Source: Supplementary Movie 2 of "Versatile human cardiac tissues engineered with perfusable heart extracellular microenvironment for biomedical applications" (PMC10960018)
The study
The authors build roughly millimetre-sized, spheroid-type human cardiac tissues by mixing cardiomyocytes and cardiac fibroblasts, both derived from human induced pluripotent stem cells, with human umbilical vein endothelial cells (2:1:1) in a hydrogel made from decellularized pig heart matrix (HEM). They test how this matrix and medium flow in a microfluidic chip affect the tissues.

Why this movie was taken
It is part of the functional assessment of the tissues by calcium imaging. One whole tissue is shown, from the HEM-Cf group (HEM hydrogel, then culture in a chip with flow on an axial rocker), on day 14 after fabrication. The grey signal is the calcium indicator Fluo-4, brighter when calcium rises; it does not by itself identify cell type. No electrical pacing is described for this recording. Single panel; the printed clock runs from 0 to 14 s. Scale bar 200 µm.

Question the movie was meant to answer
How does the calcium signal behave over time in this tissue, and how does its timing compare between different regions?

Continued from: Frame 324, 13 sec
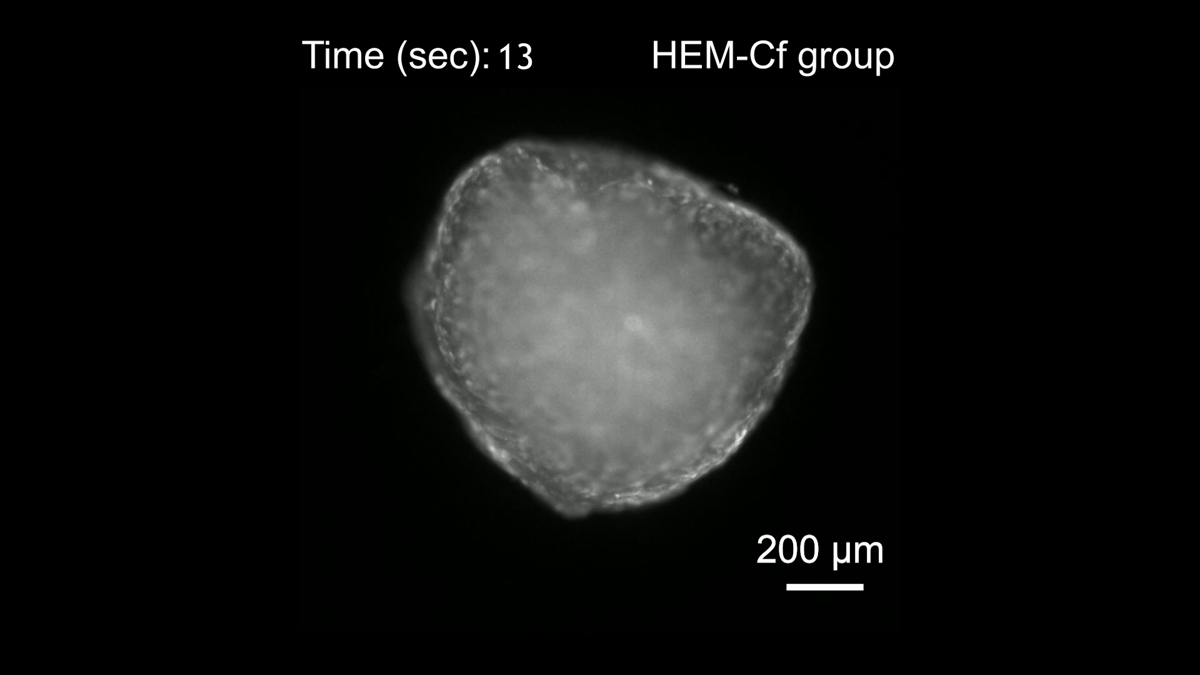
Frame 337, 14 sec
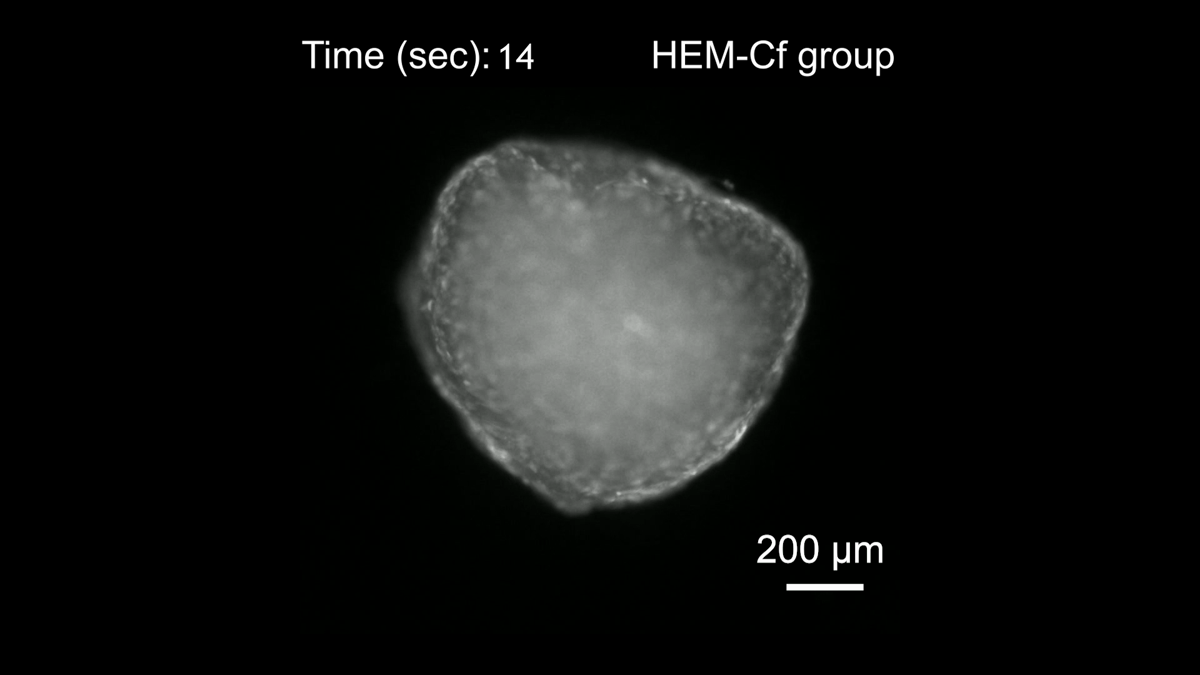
The cardiomyocytes clear the eighteenth calcium transient, relax, and start a nineteenth around the turn to clock second 14. Fluo-4 fades in graded steps to a low level, then jumps along both margins and more faintly inside. Nine cycles since the tenth upstroke took 6.8 s, or about 79 beats per minute.

The lower rim glows strongly again while the bulged edge and lower tip have already drawn back from their contracted positions, so this brightening reflects new calcium release before force builds, not movement.

So far the tissue has sustained a regular, probably spontaneous rhythm in which each fast release is followed by slower clearance, with no visible dropped or extra beat. Margin and interior share every transient, but the onset is ordered: here too the inward-drawn flank starts to rise while the opposite shoulder is still at its low. That fits excitation spreading across cardiomyocytes coupled by gap junctions within tens of milliseconds, although camera readout order is not excluded. Without a comparison tissue the regularity cannot be credited to the matrix or to flow.

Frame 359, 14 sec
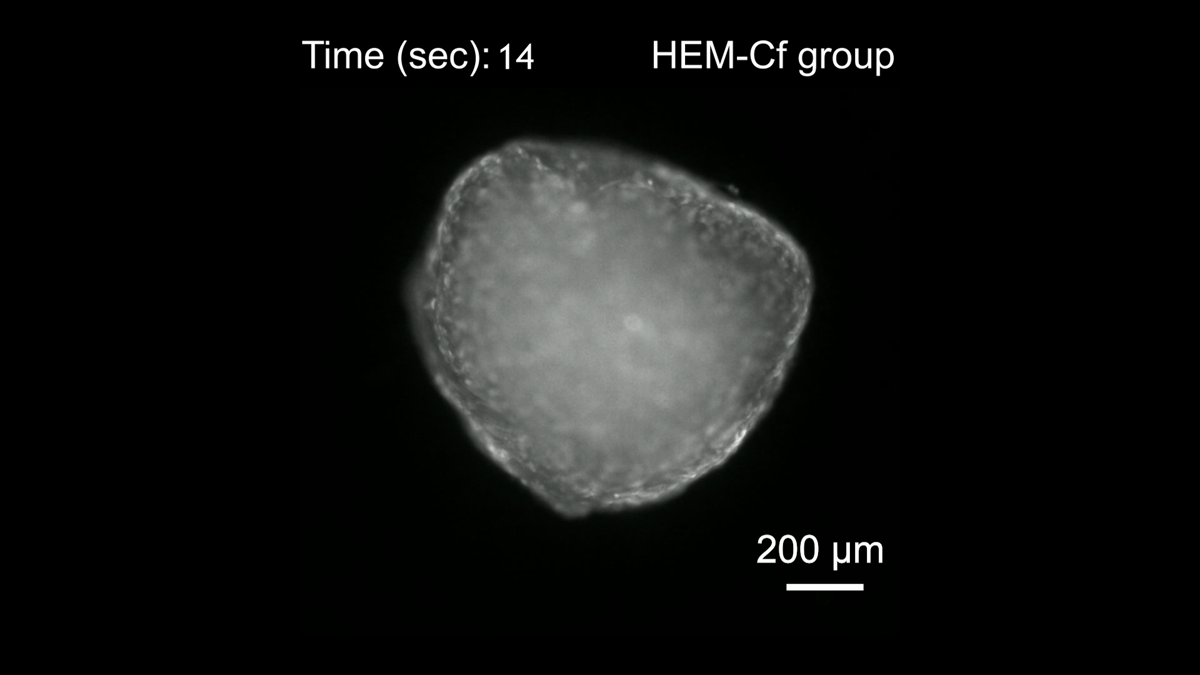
The cardiomyocytes clear the nineteenth calcium transient, relax, and fire a twentieth, which the current frame catches near its peak with the tissue contracted. Fluo-4 stays high briefly, fades in graded steps to a low phase, then jumps late in clock second 14 along both margins and more faintly inside. The last ten cycles took 7.6 s, against 6.75 s for the first nine, so the rate has eased only from 80 to about 79 beats per minute.

The two end frames separate calcium from force once more: both are bright, but the outline was nearly relaxed before and now one upper flank is drawn inward by about 17 µm while the opposite edge bulges around the almost fixed centre. The elongated rim cells move with this deformation; they may be carried passively by neighbouring cardiomyocytes, since the dye cannot show whether they contract.

The inward-drawn flank leads this last upstroke as well, being almost fully risen when the opposite shoulder is less than halfway. The order has therefore held from the first recorded upstroke to the last, which points to a stable side of origin.

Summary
This tissue beats as one unit, with a short, repeatable stagger across it. Recording began midway down an unseen beat's decay. Twenty upstrokes followed, from about 0.4 s to 14.7 s, at 0.75–0.76 s intervals (80 easing to 79 beats per minute), with no pause or extra beat. In each, Fluo-4 rose in about 0.1 s, held a plateau of about 0.2 s and fell over about 0.4 s to a similar low level (near 03 and 07), so removal, presumably by SERCA and the sodium-calcium exchanger, kept pace; an overall dimming of about 4% is probably bleaching. Force trailed calcium: the signal rose before the outline moved, then one upper flank was drawn inward by about 18 µm while the opposite and lower edges bulged by about 9–12 µm, greatest about 0.2 s after the upstroke (11 and 13). The outline recovered as calcium fell. With no pacing described, the drive is probably spontaneous, and gap junctions, not imaged here, probably spread it.

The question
Behaviour over time is clear: regular, similarly shaped transients shared by every region that could be read. Regional timing is synchronous to within tens of milliseconds but apparently not simultaneous. In all twenty beats the inward-drawn flank rises first, the centre next and the opposite shoulder last, while the outline has hardly moved (clearest at 07, 11 and 14). The offset is about 20 ms across most of the width, and odd and even beats give the same map. It corresponds to an apparent speed of roughly 3–5 cm/s, slower than the roughly 9–11 cm/s of control iPSC-cardiomyocyte monolayers [PMC7844414]. This is a projected calcium delay inferred from images effectively 50 ms apart, so the speed is approximate, and row-by-row camera readout could mimic part of it. Overlapping light hides the deep core, and without a comparison tissue neither matrix nor flow can be credited.

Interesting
First, the same flank leads every beat. A pacemaking group in or near it is the simplest explanation, though a deep source surfacing there, or camera readout, would look alike. I am fairly sure of the order, less of its cause. Rotating the tissue under a fast global-shutter camera, with voltage dye, would test it.

Second, the tissue rocks or shears instead of shrinking evenly: its margins shift around a nearly still centre. In a separate bright-field recording of what looks like the same tissue, beating at about 76 per minute, the projected area changes by only about 0.2–0.3% per beat while the outline shifts by about 16 µm. Attachment, uneven stiffness or cardiomyocyte content could explain this. Freeing the tissue, mapping stiffness and staining troponin would test it.

Third, the rim, with its elongated cells, shows a larger visible swing than the interior, about 30% against 11%. Part is probably real, since it begins before movement, but the largest swings lie where the edge moves outward, and thickness matters too. Rim cells may be fibroblasts or endothelial cells stretched passively, or coupled cells: in related microtissues, cardiac fibroblasts form connexin-43 junctions with cardiomyocytes [PMC7284308]. Cell-type-specific calcium reporters with contraction blocked, plus vimentin, CD31 and connexin-43 staining, would separate these.

